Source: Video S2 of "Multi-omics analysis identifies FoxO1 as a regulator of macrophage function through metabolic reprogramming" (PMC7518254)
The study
The authors grow macrophages from mouse bone marrow, with or without the transcription factor FoxO1 (deleted in myeloid cells), and compare their gene expression, metabolism, movement and behaviour towards tumour cells in culture.

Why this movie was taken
It is a close view of the co-culture used in the study. Macrophages (blue, labelled with an APC-conjugated antibody to F4/80) share a well with B16-F10 mouse melanoma cells expressing mCherry (red). The caption gives only the video number, so the macrophage genotype in this file is not known. Live imaging was on a high-content system in confocal mode with a 20x water objective, at 37 °C and 5% CO2. There is one panel and no printed clock; the paper gives 30 min between images in the methods and 20 min in a figure legend, so the interval here is uncertain. The file has 52 frames. Scale bar 50 µm.

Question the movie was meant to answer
How do the macrophages and the tumour cells behave, and how do they interact, if at all, over time in the same well?

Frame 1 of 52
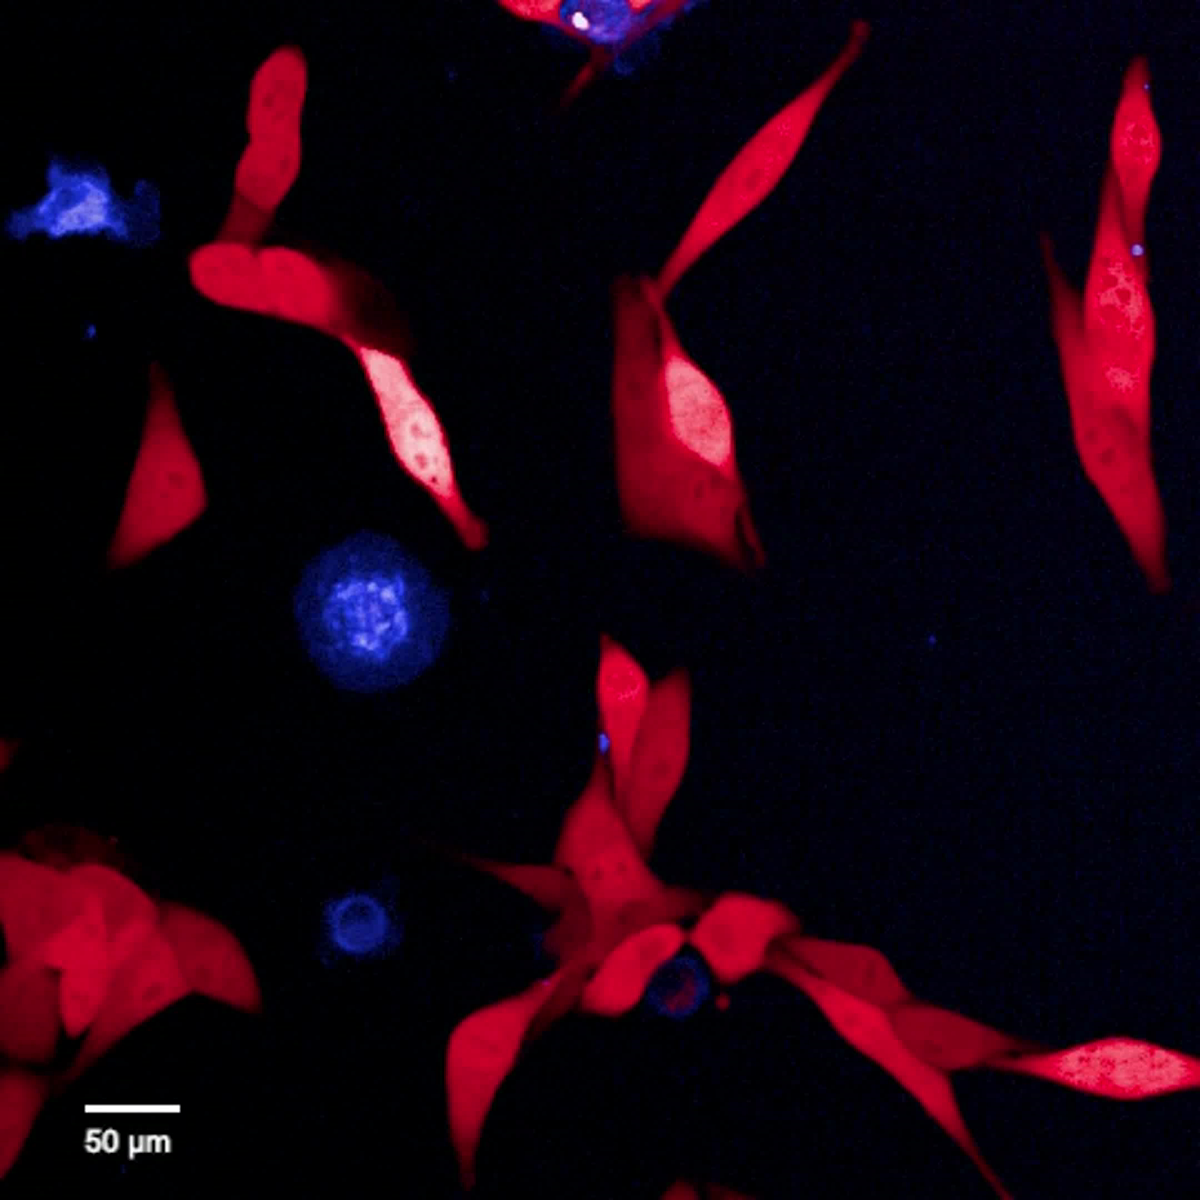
The well holds two cell populations that can compete or cooperate. B16-F10 melanoma cells fill themselves with mCherry, so their whole bodies show, and uneven expression makes neighbours distinguishable. Macrophages carry the surface receptor F4/80, tagged by antibody; the granular central signal in some is probably antibody they have internalised into endosomes. In other settings macrophages patrol by extending ruffles, probe neighbours, and engulf dead or suitably marked cells, but they can also tolerate or support tumour cells. The experiment asks which behaviour appears here, and the genotype is unknown, so nothing yet can be credited to FoxO1.

At the start, the melanoma cells are attached and look healthy: most are spindle-shaped with tapered processes, joined end to end in chains or piled into clusters, and dark spots, probably nucleoli, mark several nuclei. The few macrophages differ in state. One is spread radially like a fried egg, without an obvious front; another has an irregular, ruffled edge that suggests active protrusion; a third is small and round. Two already sit against tumour cells, at the upper edge and beside the central cluster. The latter's F4/80 rim encloses faint mCherry, which could be ingested tumour material or simply overlap in depth. One frame cannot show movement or killing.

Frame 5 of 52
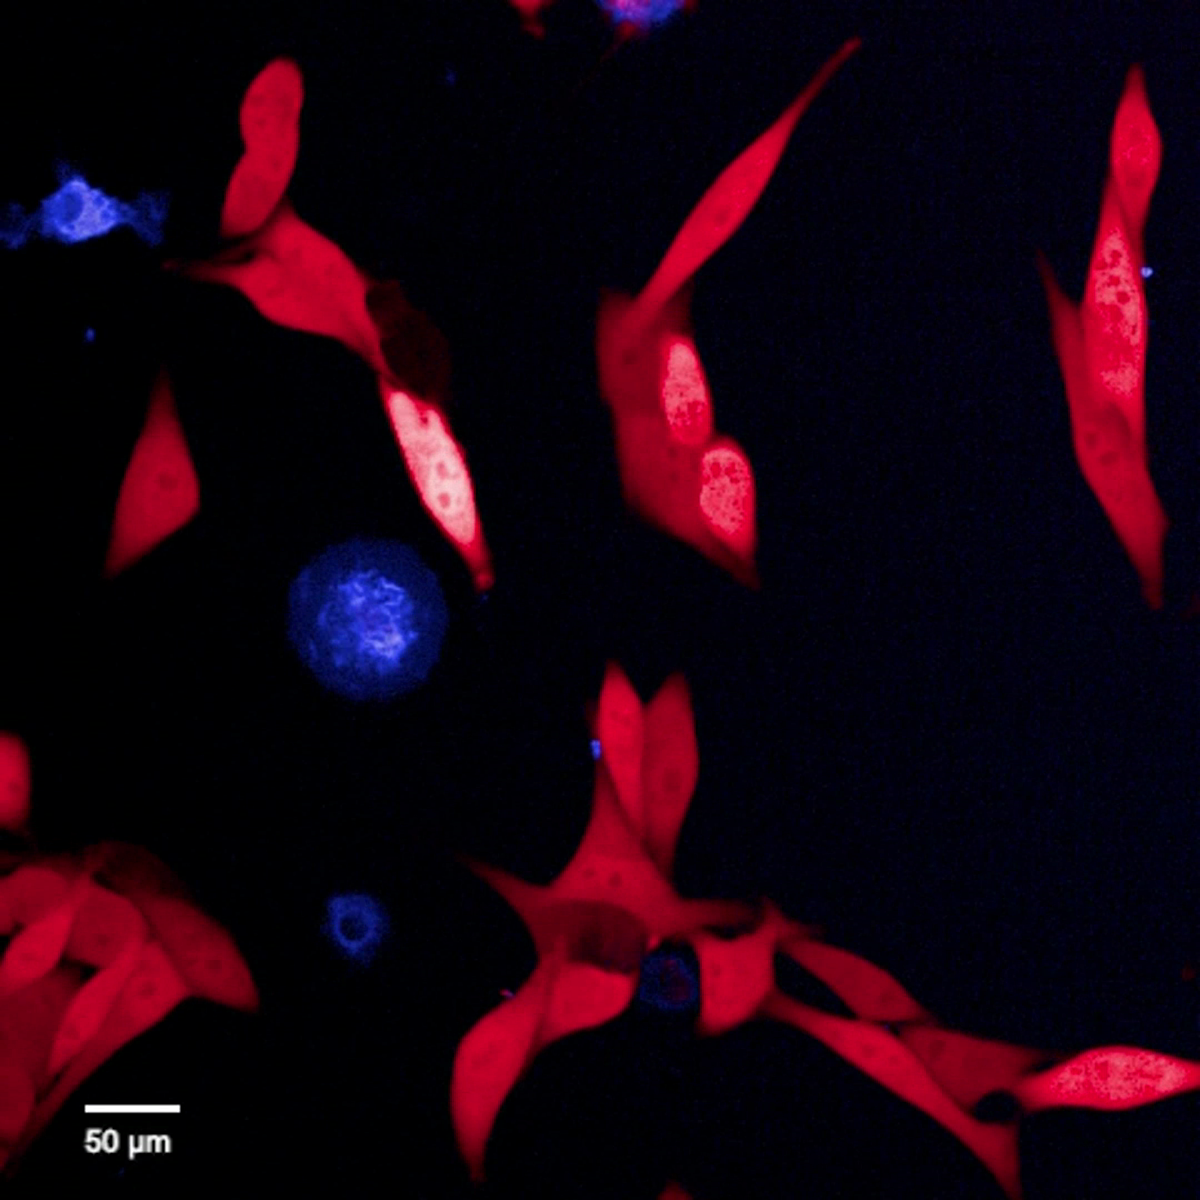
The melanoma cells keep proliferating beside the macrophages. The strongly mCherry-positive cell in the upper central group rounds up, then divides within a single interval (20-30 min), leaving two compact daughters by frame 3. Over the next two frames the daughters lengthen and small dark spots appear in them, probably nucleoli or vesicles, as expected when cells leave mitosis and re-adhere. The two rounded cells flanking the macrophage in the central cluster also flatten, perhaps after an earlier division.

Most macrophages are active without travelling. The disc-shaped one reshuffles its bright central F4/80 material from frame to frame, probably through endosome traffic and membrane turnover, while staying round and unpolarised. The ruffled one draws out two opposite arms around a stationary body. The one wedged in the central cluster stays between its neighbours, its faint internal mCherry no stronger, so progressive engulfment is not evident. A possible exception lies under the dim tumour cell across that cluster: an mCherry-poor oval shifts inward from the margin, where a trace of F4/80 lay at frame 1. This is probably a macrophage sliding beneath the cell, though F4/80 there is still barely detectable. No tumour cell visibly dies.

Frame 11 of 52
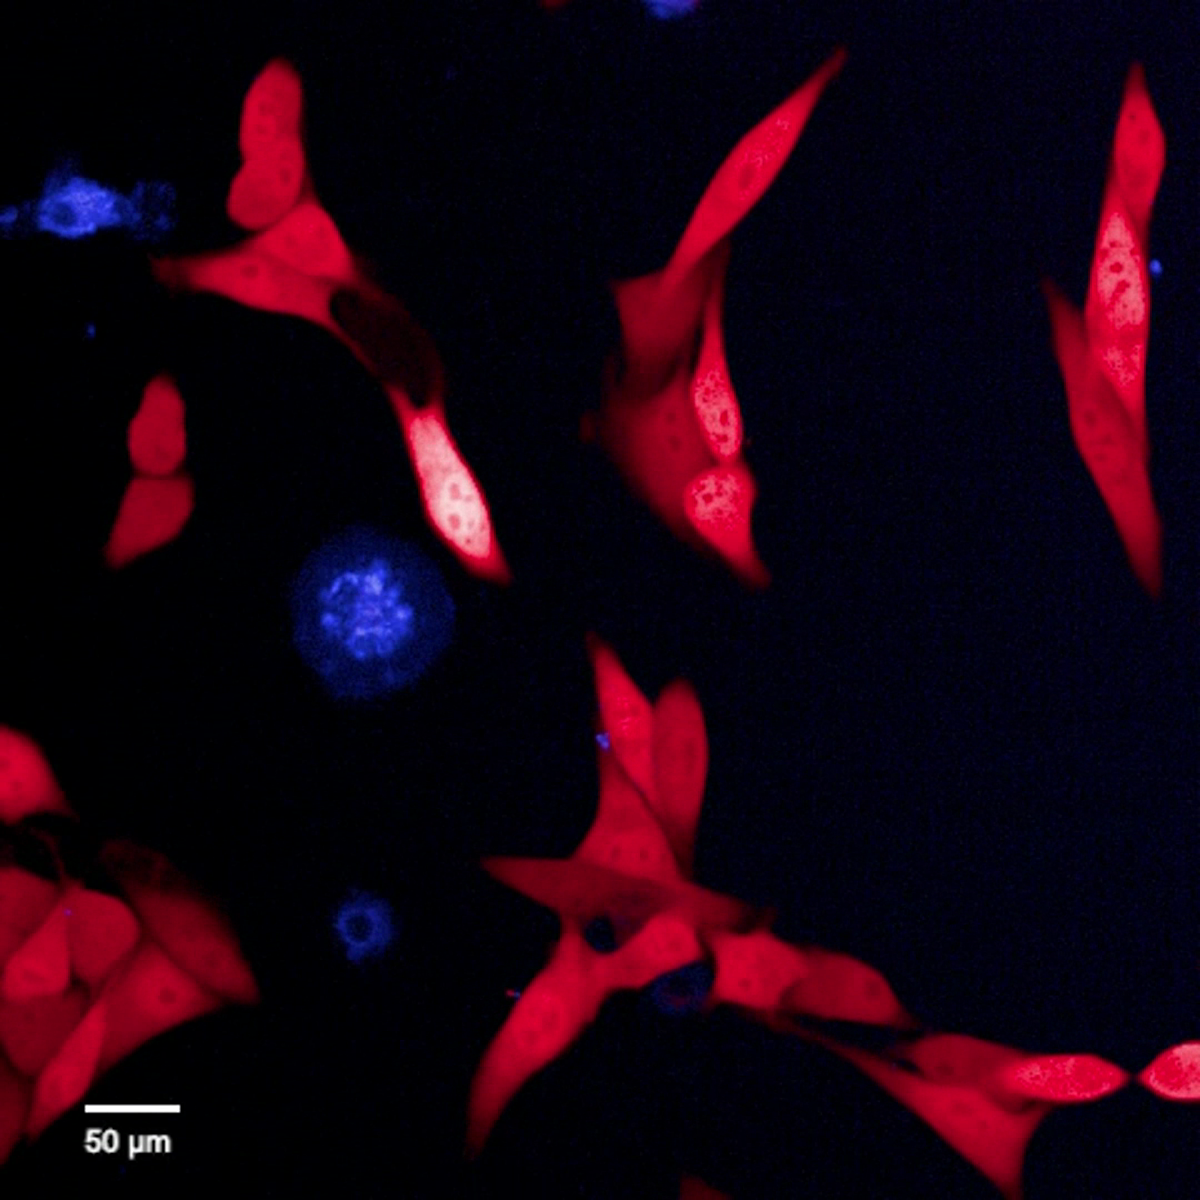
The melanoma cells keep dividing, now at two separate sites, while the macrophages neither chase nor attack them. The strongly mCherry-positive cell at the end of the lower chain shortens by frame 6 and is two rounded daughters by frame 7. They then stretch apart along the chain, their tapered ends still meeting in a thin neck, probably a lingering cytokinetic bridge. The isolated spindle cell, with no macrophage touching it, splits between frames 8 and 9, and its daughters remain stacked end to end. Elsewhere tumour cells slide over one another and rearrange within their clusters.

The mCherry-poor oval under the dim cell of the central cluster now shows F4/80, clearest at frames 6-8 and 11, so a second macrophage very probably lies beneath that cell, which stays intact. The small round macrophage briefly extends toward the open space in frames 7-8, then rounds up again near its starting point, which looks like probing without a stable front. The disc-shaped one stays put, its F4/80 clumps still rearranging, even as the brightest tumour cell's tip lies close to its rim. The wedged macrophage keeps its contact, and its neighbours remain intact.

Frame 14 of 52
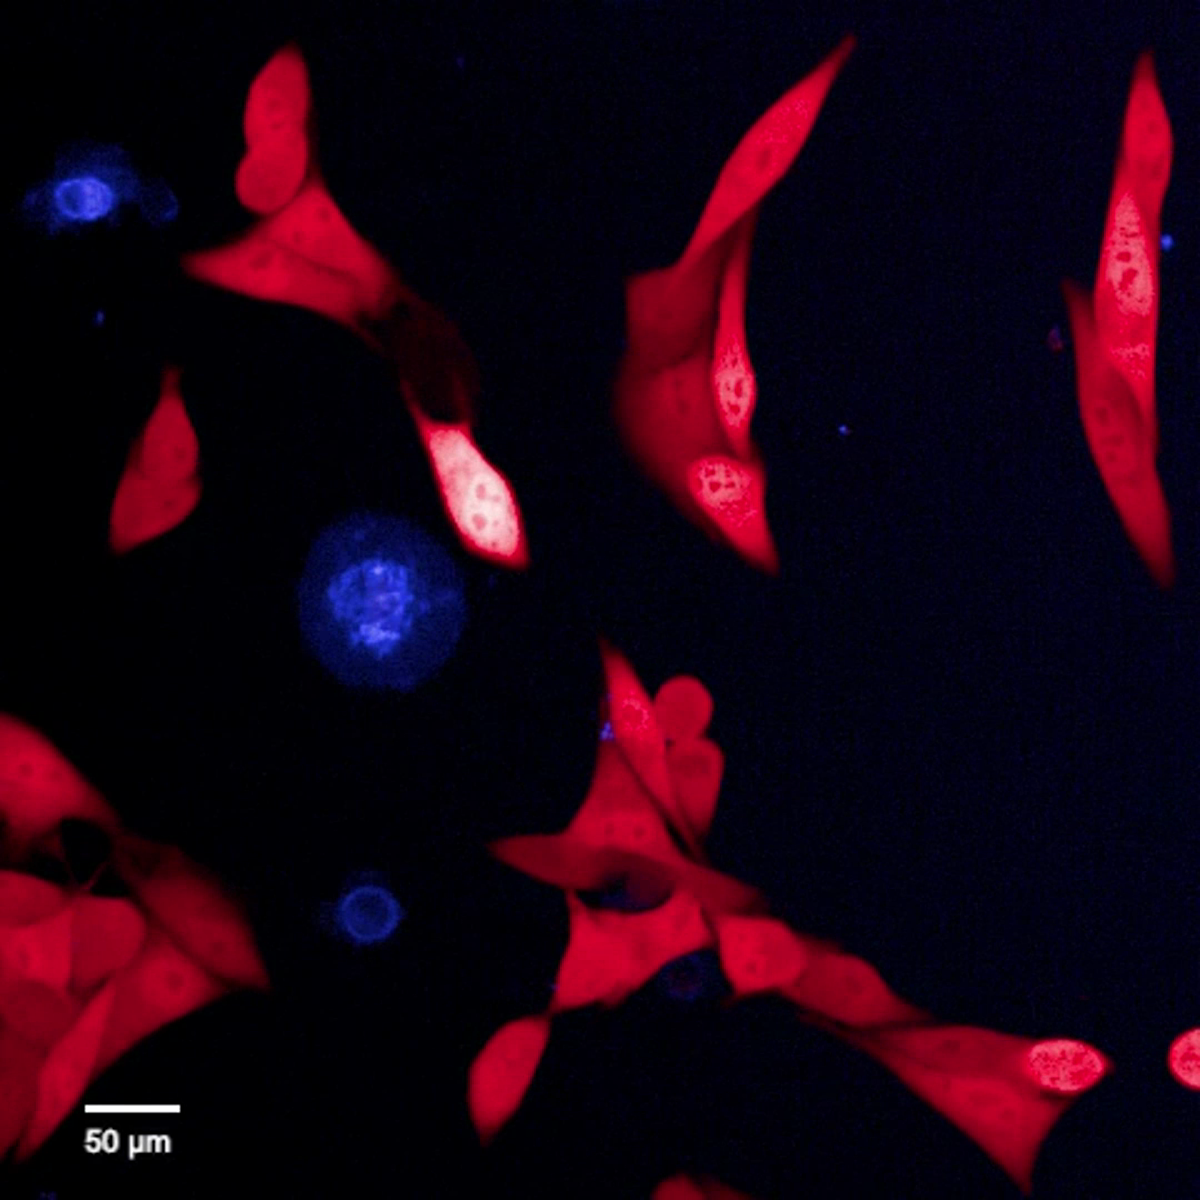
The melanoma cells keep cycling while the macrophages still make little headway. The cell forming the lower arm of the central cluster, close to the wedged macrophage, shortens at frame 12 and is two daughters joined by a narrow neck at frame 13. One daughter then flattens back into the cluster and the other tapers outward. At the top of the same cluster, another cell splits into two rounded daughters by frame 14. Division so close to a macrophage argues against strong local growth suppression. The earlier pair at the end of the chain loses its thin neck by frame 12 and separates, consistent with abscission. The brightest tumour cell shortens and broadens near the disc-shaped macrophage, but its visible nucleoli indicate that it has not entered full mitosis.

The ruffled macrophage draws in its outer arm and gathers around its body, leaving a faint veil and a small lobe: probing without net travel. The disc-shaped and small round macrophages stay put. As the tumour cells shift, the gap under the dim cell widens and exposes more of the F4/80-bearing body there, with tumour cytoplasm still partly over it. The macrophage keeps its contact with that cell, but no engulfment is visible.

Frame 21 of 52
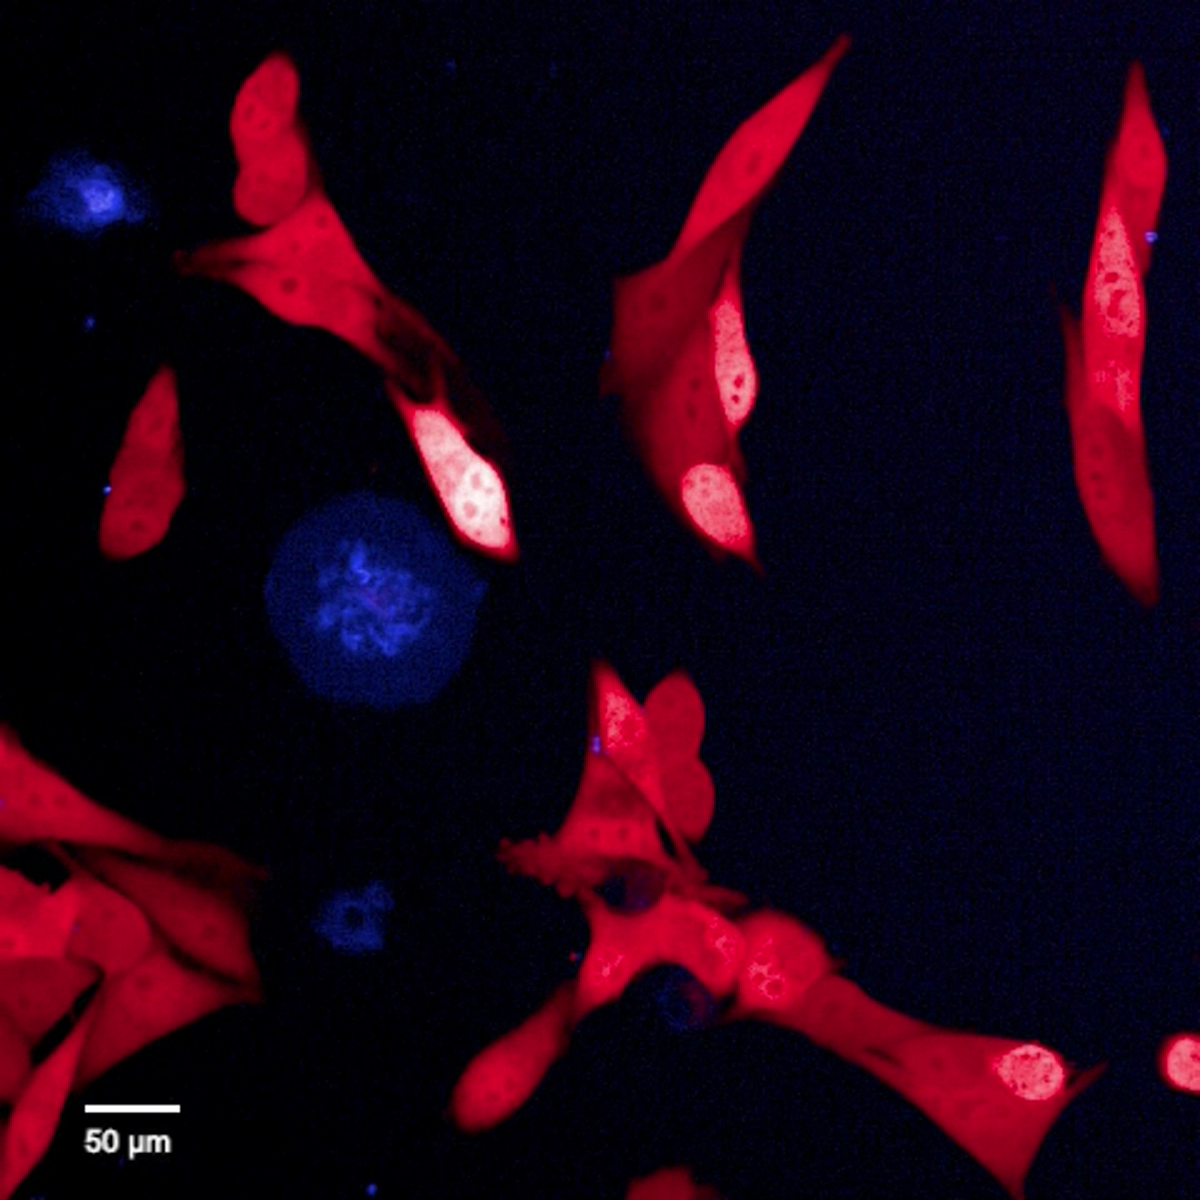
One melanoma cell, the dim spindle lying across the central cluster, abruptly loses its smooth outline between frames 20 and 21. Its outer arm becomes knobby and its opposite end ragged. This resembles the blebbing of early apoptosis, when actomyosin contraction pushes membrane off a failing cortex, and it differs from the smooth rounding of the earlier divisions. Retraction before mitosis remains possible. The macrophage beneath this cell is now a rounded F4/80 body with weak mCherry, perhaps overlap in depth. It touched the cell for many frames before the change, so contact alone neither killed it quickly nor shows killing now. Cells beside the wedged macrophage gain bright granular mCherry patches, possibly an early sign of stress.

The disc-shaped macrophage spreads steadily, from about 93 to 115 µm across by the scale bar, until its rim meets the brightest tumour cell, which stays intact. Its area grows by half while F4/80 per unit area falls by about a quarter, so it probably flattens its existing surface. The small round macrophage puts out lobes by frame 21, while the ruffled one withdraws its side lobe; neither travels. No new division is clear, and the recent daughters at the cluster's top flatten side by side.

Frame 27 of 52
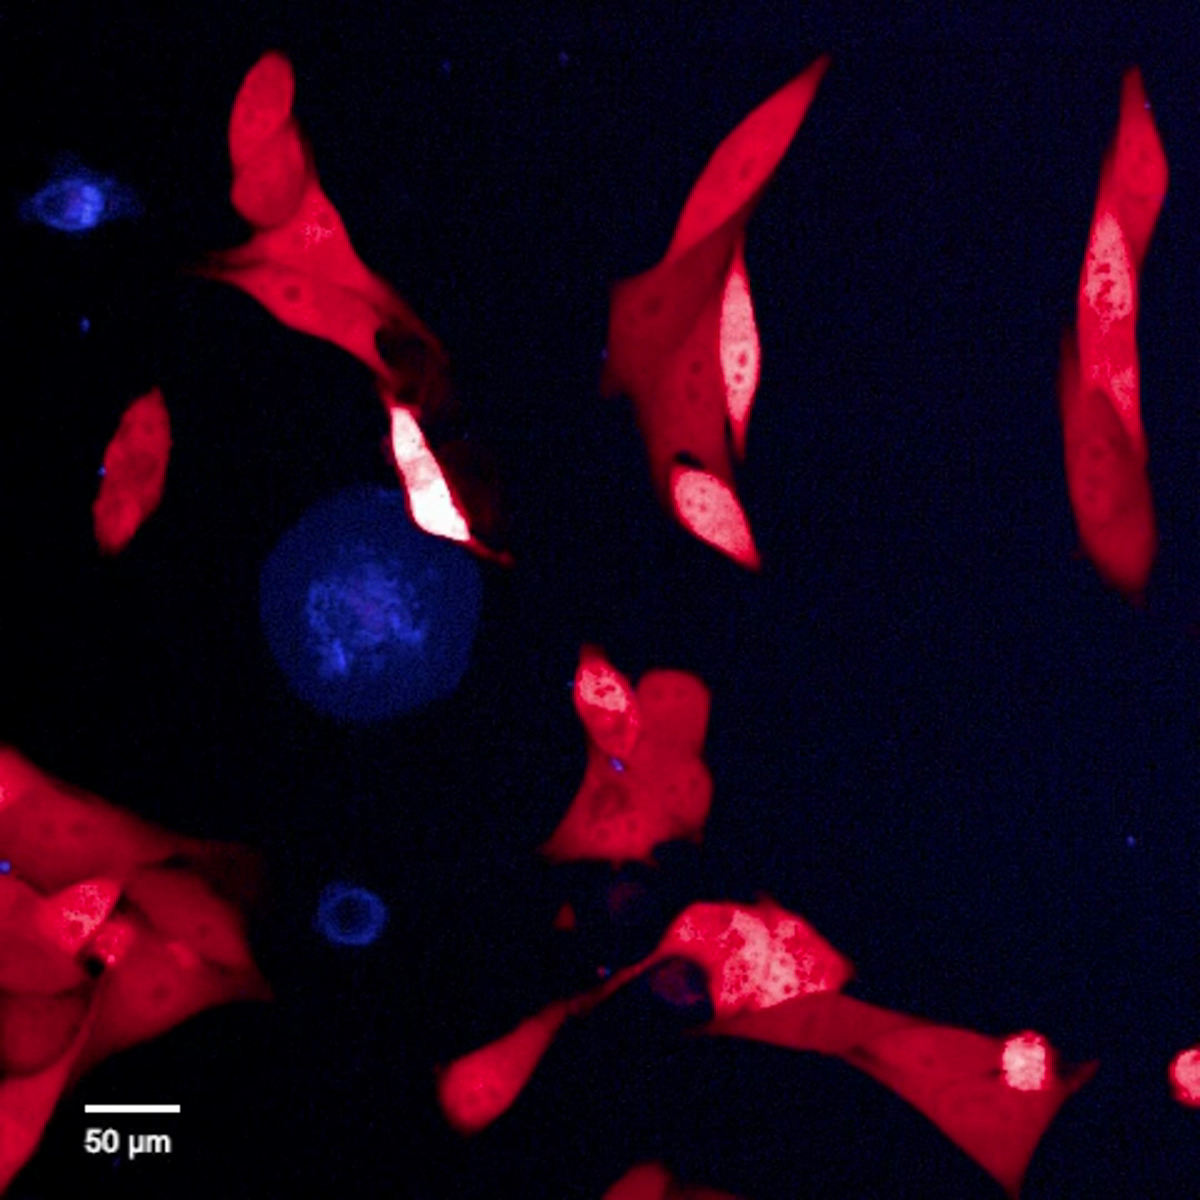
The dim melanoma cell across the central cluster breaks up, making the apoptosis-like reading much stronger and pre-mitotic retraction unlikely. Its body thins around the macrophage in the gap by frame 24, and by frame 25 only small mCherry fragments remain, a course of roughly 80-120 min. The round fragment beside this macrophage is gone by frame 26, but the faint mCherry over the macrophage predates the break-up, so uptake is possible rather than shown.

This death is not unique to macrophage contact. In the large lower group an oval cell collapses between frames 23 and 24 into granular fragments with no macrophage body visible beside it. At the end of the lower chain, one daughter of the early division shrinks into a compact, ragged-edged body. Shared stress or soluble factors therefore compete with contact killing.

Losing the dim cell splits the cluster in two. The cell at its top pulls in its long tail and becomes compact, while the cells beside the wedged macrophage remain intact despite lasting contact. Between frames 26 and 27 the brightest tumour cell contracts sharply, leaving a thin retraction fibre over the rim of the disc-shaped macrophage; detachment, early death or rounding for mitosis are all possible. The other macrophages barely travel, and no division is clear.

